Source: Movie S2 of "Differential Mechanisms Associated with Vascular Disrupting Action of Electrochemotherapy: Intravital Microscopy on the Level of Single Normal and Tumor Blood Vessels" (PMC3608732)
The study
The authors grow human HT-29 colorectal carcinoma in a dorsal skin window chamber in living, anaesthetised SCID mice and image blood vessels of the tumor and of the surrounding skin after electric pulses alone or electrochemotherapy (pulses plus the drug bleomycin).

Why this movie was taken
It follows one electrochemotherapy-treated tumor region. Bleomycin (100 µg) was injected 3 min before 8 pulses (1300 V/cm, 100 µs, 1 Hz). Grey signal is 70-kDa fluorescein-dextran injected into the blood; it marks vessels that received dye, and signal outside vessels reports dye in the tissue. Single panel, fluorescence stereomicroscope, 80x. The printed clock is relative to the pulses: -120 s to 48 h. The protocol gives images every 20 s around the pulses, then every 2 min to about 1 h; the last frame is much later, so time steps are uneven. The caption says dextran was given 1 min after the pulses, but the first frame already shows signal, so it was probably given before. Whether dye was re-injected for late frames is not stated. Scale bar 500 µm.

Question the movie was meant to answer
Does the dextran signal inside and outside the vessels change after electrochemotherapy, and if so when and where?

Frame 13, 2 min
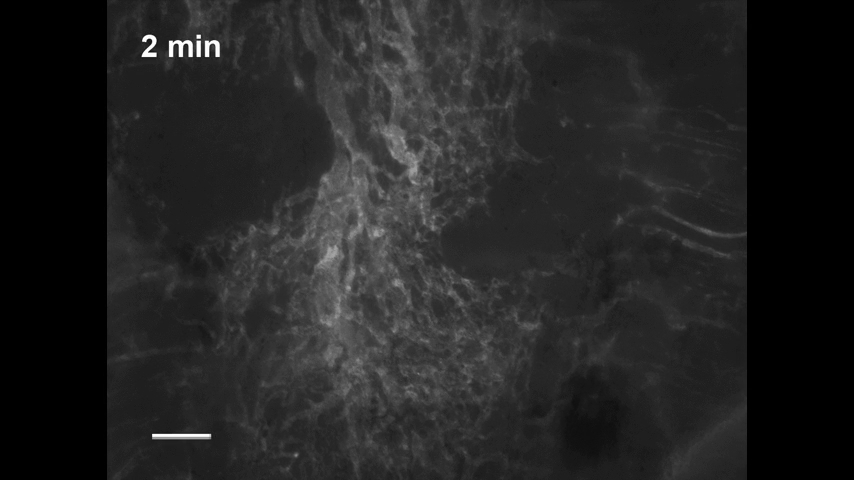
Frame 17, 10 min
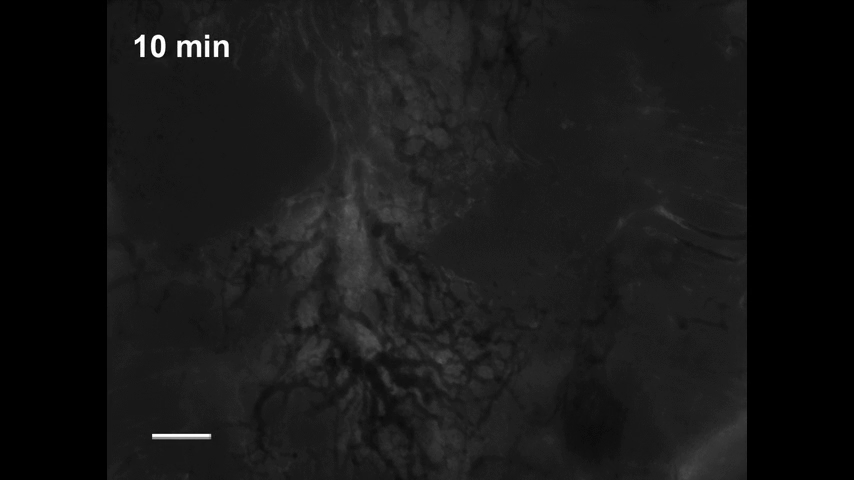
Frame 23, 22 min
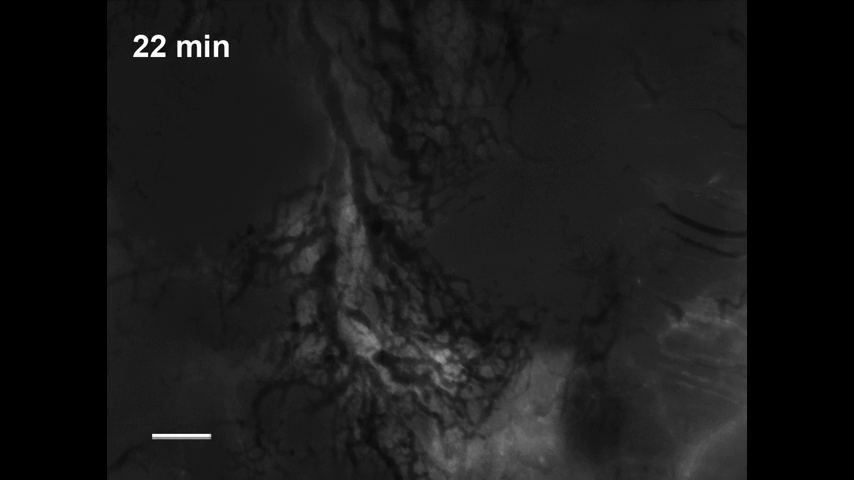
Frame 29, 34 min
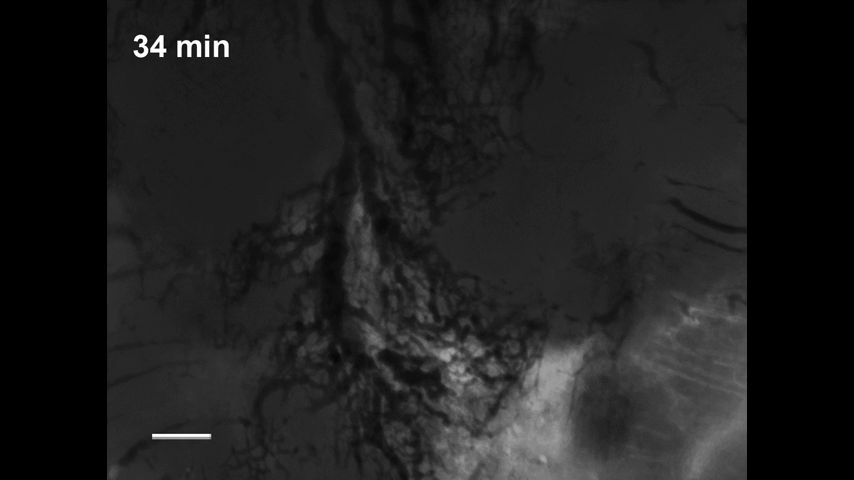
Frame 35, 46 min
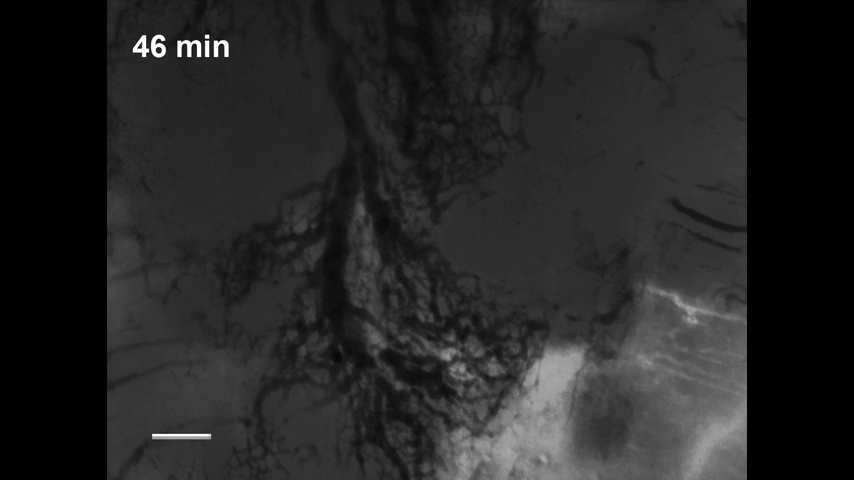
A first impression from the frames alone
Two opposite waves: vessels lose dye from the periphery inward while tissue dye moves from the trunk outward. Vessel contrast reverses first in the lower and outer bed (4-6 min), then in most of the mesh (10 min), and last in the trunk (12-14 min). Extravascular dextran goes the other way: tissue around the lower trunk branches (10-20 min), the patch beyond the lower mesh (16-34 min), both flanks (26-58 min), then the more distant flank and one avascular area by 4 h. A vascular lock that starts peripherally, with the last patent segment near the trunk supplying most of the leak, would link the two waves. Interstitial fluid would then carry the dye outward. The order is seen; the causal link and the outward fluid flow are inference, since separate host vessels could supply the edge and flanks.

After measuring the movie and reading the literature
Vessels darken bottom to top; dye leaks patchily
In the one treated tumor window that could be tested, vessels turned from bright to dark after electric pulses plus bleomycin, mostly from the bottom of the view to the top, while dye appeared in the tissue as separate patches and not as a wave spreading outward.

The tests that would settle cause (red-cell imaging, flow tracking, a bleached interstitial spot, a second mouse with dye given before the pulses) cannot be run here. What follows concerns one movie of one mouse.

The claim has two halves: vessels lose dye from the periphery inward, and tissue dye moves from the trunk outward. The first is partly right; the second is not.

Vessels do change sign. They are bright at 2 min and mostly dark by 16 min: reversed vessel pixels go from 0% at 100 s to 77%, against under 1% in untreated S1. Local contrast is immune to the brightness steps at frames 14 and 17. Lower-trunk lumen ends below the avascular floor (19 against 47), so something absorbs light. Packed red cells fit, and stacking is known histologically in pulsed normal skin, but they were not seen here.

The main order is bottom to top. It holds in 9 of 9 columns and in lumen brightness alone (rho -0.58; 279 of 317 blocks), though correcting for spatial clustering leaves modest evidence (32 superblocks, p = 0.037). Outer-before-inner holds in 4 of 9 rows, mainly the upper bed, and overall the outer bed is slightly later (rho +0.19). Along the trunk, darkening climbs about 2.8 mm between 4 and 12 min. Slow blood movement and staggered local loss cannot be separated at 2-min sampling.

Tissue patches appear at about the stated times, and the coarse half-rise map does start near the lower trunk. But it is not a front. The lower-trunk patch and the wedge both start at 16 min; the ground between follows at 24-26 min and stays dimmer. The wedge reaches 155 against 82 in its supposed source. On the left, signal falls inward from the frame edge (74 to 32); at lower right the corner leads. Separate, largely host, vessels explain this better. In S7 host tissue rises 8 to 199 and tumor centre 10 to 48; S6 looks similar. Unequal depth limits reading brightness as concentration.

The paper already reports the lock and host leakage, and its Figs 2, 5 and 7 show dark vessels on bright host tissue. None of its seven figures shows an order within the bed. It says no tumor vessel leaked after ECT, citing this movie. Tissue between lower-bed vessels rises from 1.8 to 4.5 times the avascular reference, but no tumor outline is given, so a contradiction is not established.

What remains is an unreplicated darkening order in one mouse, made of known ingredients and not described in the passages I read.

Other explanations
1. First reader's linked waves (last patent trunk segment feeds the leak; interstitial flow carries it out): about 7%. For: lower-trunk tissue is among the first to brighten; upper trunk darkens last; coarse half-rise order runs hot spot, wedge, flanks. Against: the brightening is beside the LOWER trunk, which had already darkened by 6-10 min; wedge simultaneous with and brighter than its supposed source; gap filled last; flanks brightest at frame edge.
2. Creeping front of undyed blood entering at the lower end, as main cause of darkening order: about 25%. For: ordered darkening along the trunk. Against: circulating blood should still carry dextran; 2-min sampling cannot separate motion from staggered fading; flow direction unknown.
3. Bleaching, gain or focus as cause of the reversal: <5%; as contributor to order: about 10%. For: field-wide steps. Against: sign of local contrast is gain-independent; lumen below floor; S1 does not reverse on the same schedule.
4. Order produced by uneven tissue haze: about 10% after testing. Against: lumen brightness alone keeps the trend (rho -0.58); lower vessels are dark at 4 min, before tissue rises at 12-16 min. For: 27 low-bed blocks drop out of that test.

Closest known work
Nearest: PMC3608732 (source, opened): same lock, host leakage and dark vessels on bright tissue; lacks the order of darkening. PMC3464392 (opened, keyword passages): same group, window chamber in normal skin; pulse-induced lock, dextran leakage, erythrocyte stacking at 1 h; no tumor or bleomycin, no regional order in passages read. PMC4368817 (opened, passages): same pulses, 70-kDa dextran leakage modelled as diffusion; no tumor-wide wave in passages read. PMC7019176 (opened, passages): photodynamic therapy, patchy no-flow tumor areas and leakage just outside tumor at 2 h; no time-resolved order. PMC2361464, PMC3583184: search results only, not opened. Left as new: only the bottom-to-top darkening order in one mouse.

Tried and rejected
Direct registration to a 46-min frame failed across the contrast reversal; sequential registration used. Half-contrast time keeps only a weaker height trend (rho -0.27), no trunk-distance effect (0.03), and an upper-edge zone as late as the trunk. Best radial 'inward' centre lies outside the image, i.e. a vertical gradient. A first vessel mask caught text and scale bar and was replaced. The bottom-left trace and part of one kymograph in a check fell in a masked area and were ignored. Superblock permutation weakened the order claim to p = 0.037.

